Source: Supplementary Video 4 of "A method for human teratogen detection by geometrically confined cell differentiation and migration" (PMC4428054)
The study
The authors grow human pluripotent stem cells as circular colonies of set size on Matrigel islands, with the surrounding surface passivated to limit outgrowth. They induce mesoendoderm differentiation with Activin A, BMP4 and FGF2 in serum-free medium, and test whether drugs alter how the colonies develop.

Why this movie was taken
It is the Penicillin G-treated colony, one of a set that also includes untreated, non-induced and Thalidomide-treated colonies. The related experiment in the text used 200 µg/ml, reported as non-cytotoxic; the video caption gives no dose and does not name the cell line (the paper used H9, H1 and IMR90 iPS cells). Single panel, phase contrast, 10X objective, no fluorescent marker. About one quarter of a circular colony is in view (the screening colonies were 1 mm in diameter). One image every 20 min, clock printed from 0 to 72 hr, starting at induction. Scale bar 100 µm.

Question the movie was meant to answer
How do the cells and the overall form of the colony behave during three days of mesoendoderm induction with Penicillin G present?

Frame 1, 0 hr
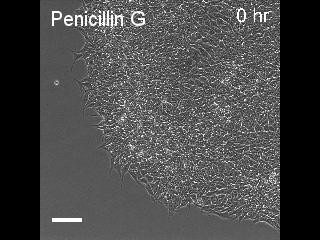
Human pluripotent stem cells grow here as an epithelial sheet, joined by E-cadherin junctions and anchored through integrins to a circular Matrigel island, with passivated surface beyond it. Activin A (Nodal-type SMAD2/3 signalling), BMP4 (SMAD1/5) and FGF2 (ERK) have just been added. In other pluripotent cultures this combination switches on Brachyury and drives a primitive-streak-like epithelial-to-mesenchymal transition, in which cells loosen their junctions and become motile. In confined colonies, edge cells often respond differently from central ones, because junctional tension, crowding and access to signals vary with radius. The experiment asks whether Penicillin G, which targets bacterial cell-wall synthesis and has no obvious target in these cells, leaves that collective movement and patterning undisturbed.

At induction the colony is a continuous, tightly packed sheet, with no gaps, ridges or mounds in the visible quarter. Individual borders are hard to resolve at this density. Cells at the margin extend tapered, spiky processes a short way outward, probably protrusions or retraction fibres held at the edge of the adhesive island. Between them the border runs in smooth, concave arcs, suggesting contractile tension along the rim, and some rim cells lie elongated along it. Phase contrast cannot report fate, so pluripotency at this point is assumed.

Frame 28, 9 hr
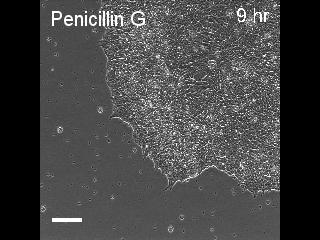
The colony is contracting as a coherent sheet: its margin has drawn inward by roughly 70–120 µm, fastest between about 1 and 5 hr, and the visible area has shrunk by about a fifth. Actomyosin tension carried through cell junctions is probably overcoming integrin adhesion at the rim. Marginal cells lose most of their spikes, and the border becomes deep concave arcs strung between a few anchors. One lower anchor keeps its tip in place through 6 hr while neighbouring cells retreat, then lets go by 7 hr, which argues for local detachment rather than stage drift. The phase-bright rim suggests a thickened, rounded-up edge, perhaps with a contractile actin cable.

Bright, rounded clusters appear over the sheet by 1 hr and are sparser by 9 hr, while rounded bodies collect outside. These are probably shed, stressed or dying cells after the medium change, though phase contrast cannot confirm death. No cells visibly migrate out individually, so there is no sign yet of EMT-like dispersal. The study's colony kept in basal medium without induction shrinks by about 15% over the same hours, and the untreated induced colony by about 10%, so this contraction needs neither Penicillin G nor the inducing factors. Handling or the change of medium is a likelier trigger.

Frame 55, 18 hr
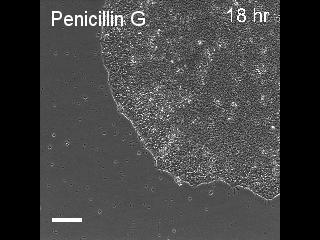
The colony has stopped contracting and is evening out its outline. Its left-hand anchor weakens and is gone by 15 hr, pulling that corner in by about 50 µm, while the deep bay along the lower margin fills outward by roughly 45 µm. Retreat at the tips and advance in the bays suggest that rim tension is being redistributed, with cells in the bays spreading back onto Matrigel vacated earlier. Cell division could add to this, but individual mitoses cannot be resolved. The rim stays continuous and no cells break away, so any EMT under way has not become outward dispersal.

Inside, cells lose their coarse, bright texture, first in the central region from about 13 hr, leaving a granular band nearer the margin that then thins. Central cells are probably flattening or fitting together more evenly, a radial difference consistent with edge and centre responding differently. A slight focus change could contribute, and the texture does not report fate. Scattered bright clusters persist, possibly rounded or extruded cells.

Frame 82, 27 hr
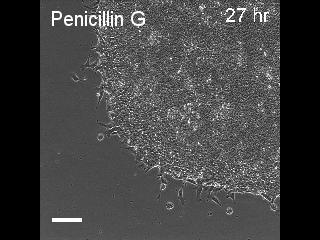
The colony is switching from a taut, smooth-edged sheet to one that releases individual cells at its rim. As the bays finish filling, a marginal cell pushes out a long process from about 20 hr. By 22 hr a single cell lies free beyond that stretch of edge, probably the same one, and over the next hour it alternates between rounded and spindle shapes, as a crawling cell that grips and releases would. By 25–27 hr many tapered cells protrude or lie free along both sides. The sheet's own margin also advances by roughly 25–45 µm, so sheet spreading and single-cell escape occur together.

This fits an EMT-like change at about one day of induction: marginal cells probably weaken E-cadherin junctions and gain protrusive, integrin-based motility. The untreated induced colony releases its first cell at about 21 hr and the non-induced colony releases none, so escape depends on induction and Penicillin G neither blocks nor clearly delays it. Without Brachyury or cadherin markers, the fate of these cells remains unknown. They stay near the colony, probably on Matrigel exposed by the earlier contraction.

Several escaped cells are round, perhaps dividing or loosely attached. The interior remains dense and now lacks the clear granular outer band.

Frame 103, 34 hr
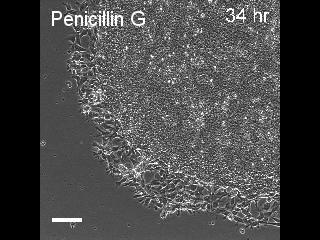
Cells keep leaving the epithelial edge and are building a loose, mesenchyme-like belt around a still compact core. Between 28 and 31 hr, spindle-shaped and branched cells multiply outside the margin. By 32 hr they touch one another in an open meshwork, and by 34 hr more cells have filled many of its gaps, leaving a belt about 90–120 µm wide. The dense sheet's edge stays nearly in place, so the new ground is taken by emigrating cells rather than by the sheet advancing, which strengthens the EMT-like reading.

From about 32 hr the belt's outer limit hardly advances and follows a smooth arc, with some cells lying along it. Migrating cells have probably reached the edge of the Matrigel island, regaining ground lost in the early contraction, and integrins find no grip beyond. A round cell near the left-lower margin seems to become a pair by 28 hr, possibly a division, so proliferation may also help fill the belt.

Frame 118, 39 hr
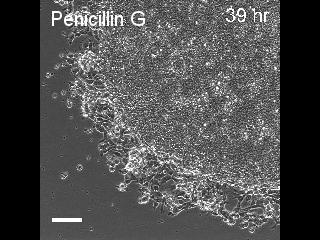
The mesenchyme-like belt is remodelling from an open meshwork into clumps and strands. Cells first gather into phase-bright clusters near the lower margin at about 35 hr. Clusters then appear, loosen and re-form elsewhere along the belt within an hour or so, and by 38–39 hr they are more widespread. Emigrated cells probably keep some cadherin adhesion and contractility, so neighbours pull together and open gaps where the matrix holds them weakly. Crowding against the island limit could add to this, as could rounding for division or death, which phase contrast cannot separate.

The belt's smooth outer arc becomes ragged, and by 39 hr several rounded cells lie about 80–150 µm beyond it. Their shape suggests detached or barely attached cells on passivated surface rather than crawling migrants, so the limit still seems to hold. The compact core keeps its edge roughly in place, with only uneven bright patches inside, so the strongest reorganisation remains peripheral.

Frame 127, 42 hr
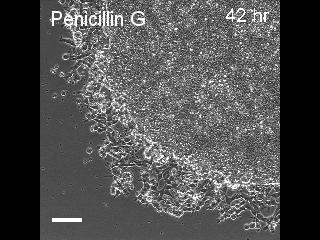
Two processes now run side by side: emigrated cells keep the belt in rapid turnover without taking new ground, and the core epithelium starts to draw inward. The cluster against the core's lower-left edge tightens at about 40 hr, leaving an open pocket beside it, then loosens within the hour. New gaps open farther out at about 41 hr, cells line up as parallel strands around 42 hr, and by the last frame they have largely filled that region again. This reversibility argues for live, motile cells making and breaking brief contacts, probably by cadherin adhesion and actomyosin pulling, rather than progressive clumping or mass death. The 20-min sampling is too coarse to follow individual cells.

The belt's ragged outer limit fluctuates but does not advance consistently, so the island boundary probably still confines the cells. Meanwhile the core's edge becomes a phase-bright rim and moves inward by roughly 15–25 µm. Tissue in the outer 200 µm of the core travels with it at about 4–5 µm/hr, while tissue nearer the centre hardly moves. That gradient means the periphery is being crowded inward, which fits contraction or inward migration of marginal cells and excludes stage drift.

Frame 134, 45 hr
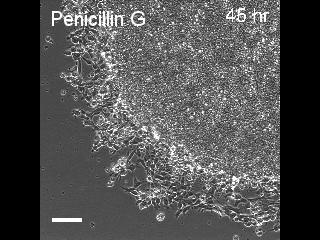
The core epithelium is drawing inward, handing ground to the belt, while the emigrated cells keep breaking and remaking contacts. The core's edge has moved inward by roughly 25–40 µm around the visible quarter, while the belt's outer limit has not advanced. Tissue just inside the edge moves inward with it at about 5–6 µm/hr, so the core is contracting or its marginal cells are migrating centrally. Cells peeling off into the belt may add to the shift, as continuing EMT would predict, but would not by themselves carry the remaining sheet inward. The bright, narrow rim at about 44 hr suits tension or piling-up at this boundary, and phase contrast cannot separate these.

A channel through the belt opens at about 44 hr and largely closes by the next image. Another then cuts in and by 45 hr isolates a rounded cluster, still tied to its neighbours by slender, stretched cells. Such tethers suggest adhesion persists under pulling. Farther along the lower margin, cells line up along the outer limit, probably guided by the island boundary.

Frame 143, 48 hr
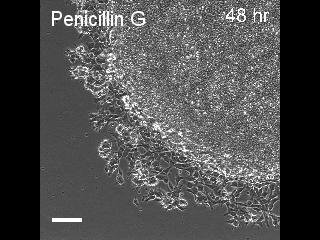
The core epithelium is resolving into a sharper compartment while the emigrated cells go on rearranging around it. A phase-bright row now follows the core's lower-left edge, clearest from about 46 hr, and that edge has shifted inward by another 15–25 µm. The outer zone of the core is still moving inward and its centre is not, so marginal tissue must be crowding or piling up behind the rim. The belt's outer limit also draws in unevenly on the left side, so contraction or inward migration looks likelier than conversion of core into belt.

The isolated cluster at 45 hr rejoins its neighbours by about 46 hr. Cells then spread into a mesh at 46–47 hr, and by 48 hr have regrouped into rounded clusters separated by gaps and bridged by thin, branched cells. That cycle supports reversible adhesion among living cells. A small clump lies off the lower margin at about 47 hr but is gone by 48 hr, probably detached and carried away, so the passivated surface still offers little lasting grip.

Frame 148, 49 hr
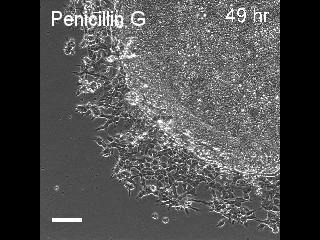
The core epithelium begins to form a distinct peripheral ring. By 49 hr a smoother, more even band lies just inside the bright rim, with fine lines running parallel to the margin, so peripheral cells are probably thickening, layering or aligning as marginal tissue moves in. The core edge retreats only another 10–15 µm, and its bright rim breaks from a nearly continuous row into patches, including a compact cluster on the left edge and a short ridge reaching into the core. Cells are probably piling up or buckling locally under contraction, although loss of marginal cells to the belt could also shift the edge.

The belt cells have switched again from clumping to spreading. The rounded clusters present at 48 hr loosen within about 20–40 min, and cells beside the lower-left core now form a denser network with few large gaps, which again favours motile cells with reversible adhesion over clumping by death. Farther up the left side clefts separate finger-like strands of cells by the last frame. The outer limit shifts both ways by tens of micrometres, with no overall advance. A small clump and several rounded cells lie beyond the belt, probably barely attached.

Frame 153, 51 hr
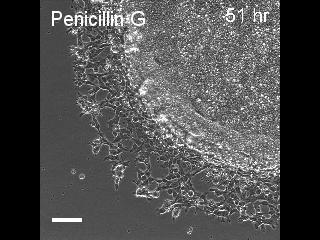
The core is still tightening, and its peripheral ring is becoming a thickened or folded band. Its outer edge moves inward by roughly another 15–25 µm, carrying the compact rim cluster with it. Just inside, the tissue moves faster, at about 10 µm/hr, the quickest inward movement so far. The smoother band first seen at 49 hr widens to about 110 µm, with short curved ridges along it, and by 51 hr a short dark line starts to mark its central border. A contracting epithelium that buckles or rolls up would give this pattern; multilayering by inward-moving cells or local growth is an alternative, and phase contrast shows no depth.

Around it, the emigrated cells close the left-hand clefts by about 50 hr, so that splitting was reversible too. From about 51 hr the network opens again, with rounded gaps ringed by thin, stretched cells, and the outer limit frays into small clusters. A short chain of rounded cells extends beyond the lower margin, then disappears within about 20 min, probably by detaching or pulling back. The belt gains no lasting ground outward.

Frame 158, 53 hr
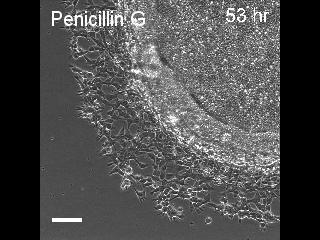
The core epithelium is separating into a thickened peripheral ring and a flatter, speckled interior. The short ridges seen at 51 hr give way by 52 hr to a dark groove that lengthens along an arc parallel to the margin. By 53 hr it sets off a smoother band roughly 100–130 µm wide, somewhat broader than before. The core's outer edge moves little, so the band grows mainly as its inner border shifts inward. A rim folding or rolling over the sheet would fit. So would layering: in circular mouse epiblast-like colonies given FGF2, Activin A, BMP4 and WNT3A, a ridge two to three cells thick forms at the perimeter by 48 hr, with N-cadherin-positive cells beneath the epithelium, and lies more centrally by 72 hr (PMC5807051). Phase contrast cannot choose between them.

The compact rim cluster becomes a short ridge crossing the band and shifts about 40 µm along it, suggesting circumferential compression or puckering.

The emigrated cells align into a nearly continuous outer cord around 52 hr, which breaks into clumps within an hour and partly reconnects, with no outward gain.

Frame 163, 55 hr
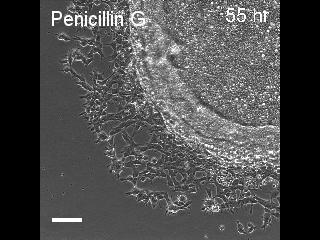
The peripheral ring of the core epithelium is folding or layering further, and its boundary is now an almost unbroken arc. The groove toward the centre joins up and shifts inward by about 20–30 µm at both ends but little between. From about 54 hr, a second, fainter set of lines runs parallel to the margin inside the ring. Concentric creases would suit a contracting sheet that buckles repeatedly or rolls inward, though cells layering in aligned sheets remains possible. The upper-left outer edge also retreats by about 20–35 µm. A bright cluster there appears to move inward across the ring, reaching the groove beside a dark dimple, so tissue may be puckering or being drawn centrally.

Outside, emigrated cells open large gaps spanned by long cords, some running from near the core to the outer limit, probably under tension. A few strands reach slightly farther out on the upper left, while rounded cells lie separate below; elsewhere the boundary holds.

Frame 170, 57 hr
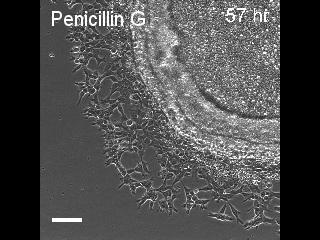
The peripheral ring of the core epithelium is still widening toward the centre, and it is now dividing into concentric strips. The groove bounding it darkens and moves inward by roughly 20–30 µm, gradually and most clearly toward 57 hr, while the outer edge shifts much less. The fainter inner crease extends up the left side into a nearly continuous arc, separating a coarse marginal strip from a smoother inner band. An advancing fold or rim rolling over the sheet would explain this, but so would cells spreading inward as a layer above or below it. The puckered site on the upper left persists as a notch and travels inward with the groove, so it is probably a local hold-up in the same movement.

Among emigrated cells, a left-side cleft opens around 56 hr and closes by 57 hr. The farthest upper-left strands have withdrawn, and rounded cells along the lower limit give way to attached, spindle-shaped ones, with no net outward gain.

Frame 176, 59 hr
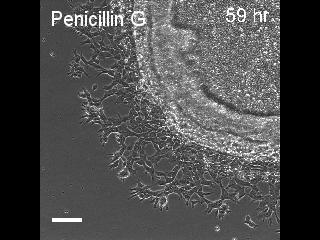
The core's peripheral ring is advancing toward the centre unevenly, with the puckered site on the upper left now leading. Between 57 and 59 hr this site grows steadily into a rounded lobe, pushing roughly 60 µm into the speckled interior, while the well-defined groove along the lower side moves only about 10–15 µm. The core's outer edge shifts little, so tissue is being redistributed inward rather than the whole core shrinking. My earlier reading of the notch as a local hold-up now looks incomplete: it seems to be a bending or folding site where the front breaks through. A thickened tongue of cells spreading over or under the sheet would look similar. The dark groove steps around the lobe's upper side but stays diffuse below it.

Outside, the emigrated cells pull into clumps at the outer limit, tethered to the core by cords around widening gaps. By 59 hr the lower-right margin has drawn back, with a small clump lying beyond it, suggesting contraction against weak adhesion.

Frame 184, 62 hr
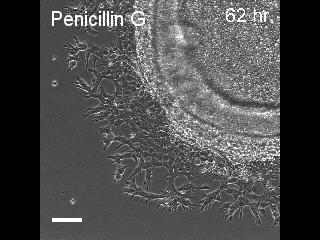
The core's inward front is evening out, as regions that had lagged behind the upper-left lobe catch up. The groove along the lower side moves about 20–30 µm toward the centre, fairly steadily, and by 62 hr it continues up the previously diffuse stretch below the lobe. The front above the lobe also advances by about 30 µm. My 59 hr reading of a breakthrough there now looks too strong, because the lobe has gained no further lead. Instead, a phase-bright patch develops in it from about 61 hr, beside a dark dimple, probably tissue thickening or puckering.

The inner crease also shifts inward by roughly 20 µm and becomes more continuous, while the core's outer edge barely moves. Both concentric strips therefore travel or widen together, which suits an inward-rolling or folding sheet, though inward cell layering remains possible.

Emigrated cells open large gaps at 60 hr, then rearrange them, ending as splayed, spiky clusters at the outer limit. They still gain no lasting ground.

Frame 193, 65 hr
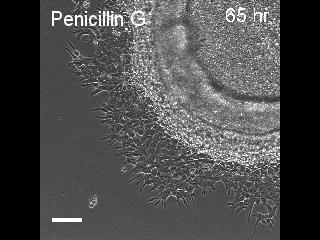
The core's peripheral ring keeps widening inward while the emigrated cells consolidate around it. The groove along the lower side moves another 15–20 µm toward the centre, and the inner crease shifts inward less evenly, fading toward the left by 65 hr. The core's outer edge, which had been drawing in, now reverses: the coarse marginal strip broadens and spreads outward by roughly 15–30 µm. A granular patch of packed cells that had sat just outside the core's lower edge is no longer separate by 65 hr, as the strip now covers that ground, so some belt cells have probably joined the core's margin. This argues against the whole core simply shrinking, and a rolling fold alone explains it less well; growth or layering could also contribute. The bright patch in the upper-left lobe rounds up by about 63 hr and persists, set off above by a dark cleft, so it is probably a lasting bulge or fold.

Emigrated cells close most of the large gaps between about 63 and 65 hr, forming a dense mesh with a short, spiky fringe. Its outer limit withdraws by up to about 40 µm in places, and one spiky cell is briefly left outside at 64 hr. Contractility and renewed cell–cell adhesion are probably compacting the belt.

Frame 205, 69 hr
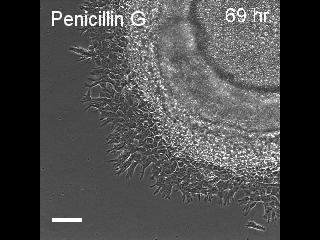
The core's peripheral ring is closing inward as a smoother, nearly continuous front. The groove at its inner limit moves roughly 30–35 µm toward the centre, steadily and at about the earlier pace, and now links past the upper-left lobe, so that tissue no longer advances as a separate bulge. The lobe's bright patch thins into a band along the groove, which weakens my 65 hr reading of a lasting bulge. The inner crease shifts much less, and its left part stays faint.

The coarse marginal strip meanwhile spreads outward by about 15–25 µm. A ring widening in both directions favours growth, layering or emigrants rejoining the edge over contraction alone, although folding may still shape the groove.

The emigrated cells keep a dense mesh and fill the lower bay by about 67–68 hr. Toward the lower right, cells stretched around a gap apparently lose a link, leaving an elongated group outside by 69 hr. The limit still shows no consistent advance.

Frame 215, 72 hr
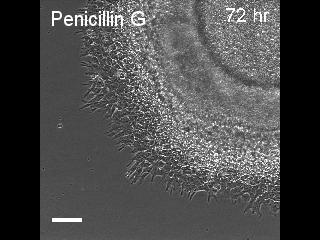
The emigrated cells are drawing in and packing against the core, so belt and marginal strip now grade into each other. The belt's outer limit withdraws unevenly, by up to about 60 µm in one stretch of the lower left after about 70 hr but by 30 µm or less elsewhere, leaving radial spikes that are probably cells or fibres stretched against weakening anchors. The coarse strip extends further over the inner belt, which fits emigrants crowding or rejoining the edge, though proliferation could contribute. The group left outside at 69 hr seems to reconnect as a ring around a gap by 70 hr, and the gap then fills, so that break was temporary.

The core's groove advances another 12–25 µm toward the centre, while the inner crease fades. Smoothing or further layering could explain this, as could a small focus shift.

By 72 hr this colony has formed concentric compartments and a motile fringe with Penicillin G present. The untreated induced colony ends in the same form, with a groove around a speckled centre, a broad ring and a spiky fringe, whereas the non-induced colony remains a plain sheet. Its overall movement therefore resembles normal induction, but mesoendoderm identity still needs markers.

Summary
Human pluripotent stem cells form a junction-linked sheet whose shape reflects contractility, cell–cell adhesion and grip on Matrigel. Within 9 hr the margin contracted by about 70–120 µm, then its bays refilled by about 21 hr. The first cell left the rim at about 22 hr and many followed by 25–27 hr, an EMT-like change that depends on induction; by 34 hr they formed a loose belt around a compact core. From 35 to 62 hr, belt cells repeatedly clumped, stretched and reconnected without lasting outward gain, probably held by the Matrigel limit. Meanwhile the core's outer edge drew in by about 100–150 µm between about 38 and 57 hr. Peripheral tissue moved inward, fastest at about 10 µm/hr around 48–52 hr, while the centre hardly moved. A smooth peripheral ring appeared by 49 hr, and from 51 hr a groove bounded it and moved steadily toward the centre until 72 hr. Folding, inward cell migration or layering could produce this, and phase contrast cannot separate them. From about 62 hr the core's outer edge spread outward again, the belt densified, and by 72 hr it had packed against the core, leaving a spiky fringe.

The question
With Penicillin G present, cells stayed motile and the colony reorganised collectively. It changed from a uniform sheet (0 hr) to a core with a dispersed belt (39 hr), then to a core with an inward-advancing ring (49–59 hr), and ended as concentric zones with a compact fringe (72 hr). The untreated induced colony passes through the same stages: first escape at about 21 hr, a clumping belt, inward movement of the rim at about 48–52 hr, and a groove around a speckled centre by 72 hr. Its belt clumps are larger and its centre is smaller at the end (radius about 180 µm, against about 240 µm here). The non-induced colony shows no escape and no ring. The Thalidomide colony closes in earlier and further, with a groove by about 46–48 hr and a more scattered belt. Penicillin G therefore leaves the collective movement broadly normal, but with one colony per condition and an unstated dose, small differences cannot be judged. In this type of assay, peripheral cells become Brachyury-positive and migrate inward to form an annulus by day 3 (PMC5561212), so the ring here is probably mesoendoderm, though nothing in the movie reports fate.

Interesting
1. The ring's groove advanced about 150–165 µm toward the centre from 51 to 72 hr, roughly 7–8 µm/hr, and after about 60 hr the outer edge did not follow it. Cells may migrate beneath or over the epithelium, or the sheet may fold. In micropatterned mouse colonies a multilayered perimeter ridge at 48 hr lies more centrally by 72 hr, with N-cadherin-positive cells beneath the epithelium (PMC5807051), which makes layering the better guess. Confocal z-stacks with mosaic nuclear labels, Brachyury and E-cadherin would test it.

2. Emigrated cells clumped and reconnected within an hour or so, then compacted into a dense belt after 63 hr, and some probably rejoined the core's margin. They may keep or regain cadherin adhesion, giving a partial or reversible EMT. The remodelling is clear, the adhesion change a moderate guess. Live E- and N-cadherin reporters, or cadherin-blocking antibodies, would test it.

3. The sheet contracted within hours, well before cells dispersed, and the non-induced colony did much the same. Induction is therefore not needed for this contraction; medium change or handling, acting through Rho-driven tension or weakened adhesion, is a likelier cause. Exposed Matrigel may have eased later escape, but was not enough, since no cells left the non-induced colony. ROCK or myosin inhibition with traction-force imaging would test the mechanism.

